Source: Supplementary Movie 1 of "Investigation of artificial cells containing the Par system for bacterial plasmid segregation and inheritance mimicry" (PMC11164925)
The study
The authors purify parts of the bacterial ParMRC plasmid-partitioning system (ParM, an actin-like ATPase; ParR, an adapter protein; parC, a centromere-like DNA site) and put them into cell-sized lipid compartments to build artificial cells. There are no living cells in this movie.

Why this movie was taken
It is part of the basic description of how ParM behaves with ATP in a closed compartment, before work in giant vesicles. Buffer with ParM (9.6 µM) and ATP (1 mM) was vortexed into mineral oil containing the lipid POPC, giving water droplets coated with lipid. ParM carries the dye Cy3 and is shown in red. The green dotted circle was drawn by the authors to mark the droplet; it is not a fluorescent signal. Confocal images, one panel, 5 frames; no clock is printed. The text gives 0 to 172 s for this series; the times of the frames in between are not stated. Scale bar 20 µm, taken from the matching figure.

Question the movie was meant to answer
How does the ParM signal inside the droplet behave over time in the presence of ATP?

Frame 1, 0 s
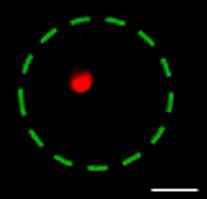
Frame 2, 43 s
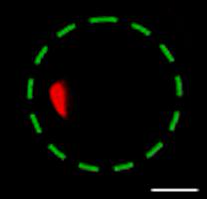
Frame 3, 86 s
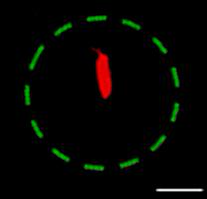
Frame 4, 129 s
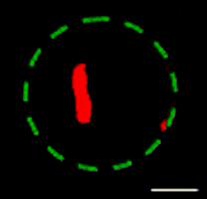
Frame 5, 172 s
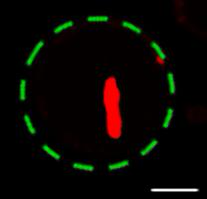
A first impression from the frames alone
Mass budget: the rod is too large to be a tightly packed ParM bundle, so it is loose, hollow, flat or optically inflated. Seen: a rod of about 26 by 6.5 µm in a droplet about 64 µm wide. Calculation: a round rod of this size is about 0.6% of a spherical droplet. Even if all 9.6 µM ParM were inside it, the local concentration would be only about 1.5 mM, or roughly 50-55 mg/ml, about 4% protein by volume. With the known rise of about 2.4-2.5 nm per subunit, that is about 75,000 filaments across, spaced about 20 nm apart, whereas a ParM filament is about 7-8 nm wide. Close packing would need a rod only about 2-3 µm thick. Inference: the object is an open, hydrated network, a sheet or tube, or a thinner bundle widened by saturation.

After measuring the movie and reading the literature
ParM rod looks too thick for its protein
In two of three imaged compartments the ParM rod looks thicker than all the enclosed protein could fill if tightly packed; overexposure causes part of this, and whether the rod is really loose is untested.

No unsaturated image, z-stack, dye calibration or electron microscopy is available for this rod, so its true thickness and packing are untested. What follows is a bound from protein supply.

ParM filaments are under 10 nm wide (established knowledge), so a micrometre-thick rod must contain very many. In frames 4 and 5 the rod appears about 26 by 6.0-6.7 µm in a 64-67 µm circle. With every ParM molecule in a round rod of that size, the concentration would be 62-69 mg/ml and filaments 21-22 nm apart; close packing needs only 2.3-2.4 µm. These densities do not depend on the scale bar. The Movie 2 vesicle is stricter as displayed: at most 19 mg/ml, spacing at least 40 nm. A third rod, in Figure R1 for reviewers, is only about 2.5-3 µm wide by eye and can be dense. So the excess is seen in 2 of 3 rods.

The weak link is the displayed width. About 60% of rod pixels are at 240 or above, and width changes by 2 µm with threshold. With free blur and gain, a dense 2.3-2.4 µm rod fits as well as a 7 µm one. I then tied brightness to the protein supply and used the thin unsaturated tail of frame 3 (1.5-2.1 µm) as a ceiling on blur. Optical blur of 0.4-1.2 µm gives true widths of 3.2-6.4 µm and spacings of 11-22 nm. A dense rod needs 1.8 µm, about 2.2 µm with later blur, at or above the ceiling. Movie 2 gives 11-36 nm at 0.4-0.8 µm blur where the fit is good. Against this, synthetic rods are recovered only when blur and saturation level are known; otherwise a 2.4 µm rod can be read as up to 6.2 µm. Larger blur does not fit Movie 2, so the model is not complete. Focus may also differ between rod and tail.

Loose parallel bundles are known: CTPS bundles have spacings around 20 and 52 nm. The nearest ParM work shows bundles in droplets and a molecule-number limit, but no density in the passages read. The source paper gives length and growth rate; I found no width or mass balance in the text, figures and reviews read. A reviewer's doubt about purity would make the supply smaller.

Verdict: the budget is sound; the displayed rod cannot be a tightly packed solid cylinder. Part of the excess is optical. I put 50% on a widened and moderately loose bundle, 35% on optical inflation alone. Sheet or tube forms have no support. One unsaturated, calibrated z-stack would decide.

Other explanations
1. Optical inflation alone, dense rod (about 35%). For: free two-stage fits accept a 2.3-2.4 µm rod (rms 2.8-4.1, optical blur 1.8-2.4 µm, 15-130-fold overexposure); the faint frame 5 interior (about 4/255), if it is 1-2.3 µM free ParM on a linear display, implies saturation near 64-147 µM, so heavy overexposure (inference); Figure R1 thin rod. Against: needs blur at the ceiling set by the tail; fails in Movie 2 at blur of 0.8 µm or less with mass-tied brightness.
2. Displayed width fully real, about 20-25 nm spacing in the droplet (about 8%). Against: clipping and threshold dependence.
3. Flat sheet or hollow tube (about 4%). No pixel evidence for it; clipped tops and no z-stack leave it untested.
4. Droplet larger than the circle (about 3%). A dense rod of displayed width needs about 7-fold more volume (diameter near 125 µm, inference). In frame 5 interior glow drops from 4.0 at 66 px to 0.6 at 88 px, circle at 75 px, so the circle is right in that plane; plane height unknown.
5. Scale-bar error: irrelevant to concentration and spacing.

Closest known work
Nearest: PMC6899551 (opened): ParMRC in water-in-oil droplets; asters are bundles of more than 20 filaments by TEM; no segregating spindles below about 10 µm droplets, attributed to limiting molecules. Same: ParM bundles, droplets, molecule-number argument. Differs: ParR/parC present; no packing density in the passages read.
PMC7618999 (opened): CTPS filaments self-bundle in vitro with spacing around 20 nm in one state and median 51.9 nm in another. Same: loose parallel bundles; differs: other protein, cryo-ET, sub-micrometre.
PMC12270681 (opened): ParM-R1 doublets under crowding agents.
PMC3794156 (opened): ParM rise 2.36 nm per subunit.
PMC11322001 (abstract only): tactoid-shaped peptide bundles in droplets.
Left as new: only a mass-budget bound on ParM bundle density in a compartment, not a measured density. Salje 2009 (in-cell ParM bundles) did not come up in searches and was not checked.

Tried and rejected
One-stage blur-and-clip fit favoured a wide rod (2.4 µm rms 8.3-9.2, 7 µm rms 4.4-6.2); set aside because later blur removes the difference. My first verdict, mostly optical artefact, was weakened by the tail-width ceiling and mass-tied fit. The synthetic control went against any firm width: wide ranges when blur and saturation are unknown. Wider optical blur (1.2-1.8 µm) does not fit Movie 2 at all (rms 10-97), so blur differs between movies or the model is incomplete. Total intensity over time not used: saturated, and scaling differs between frames (interior 0 in frames 1-4, about 4 in frame 5).

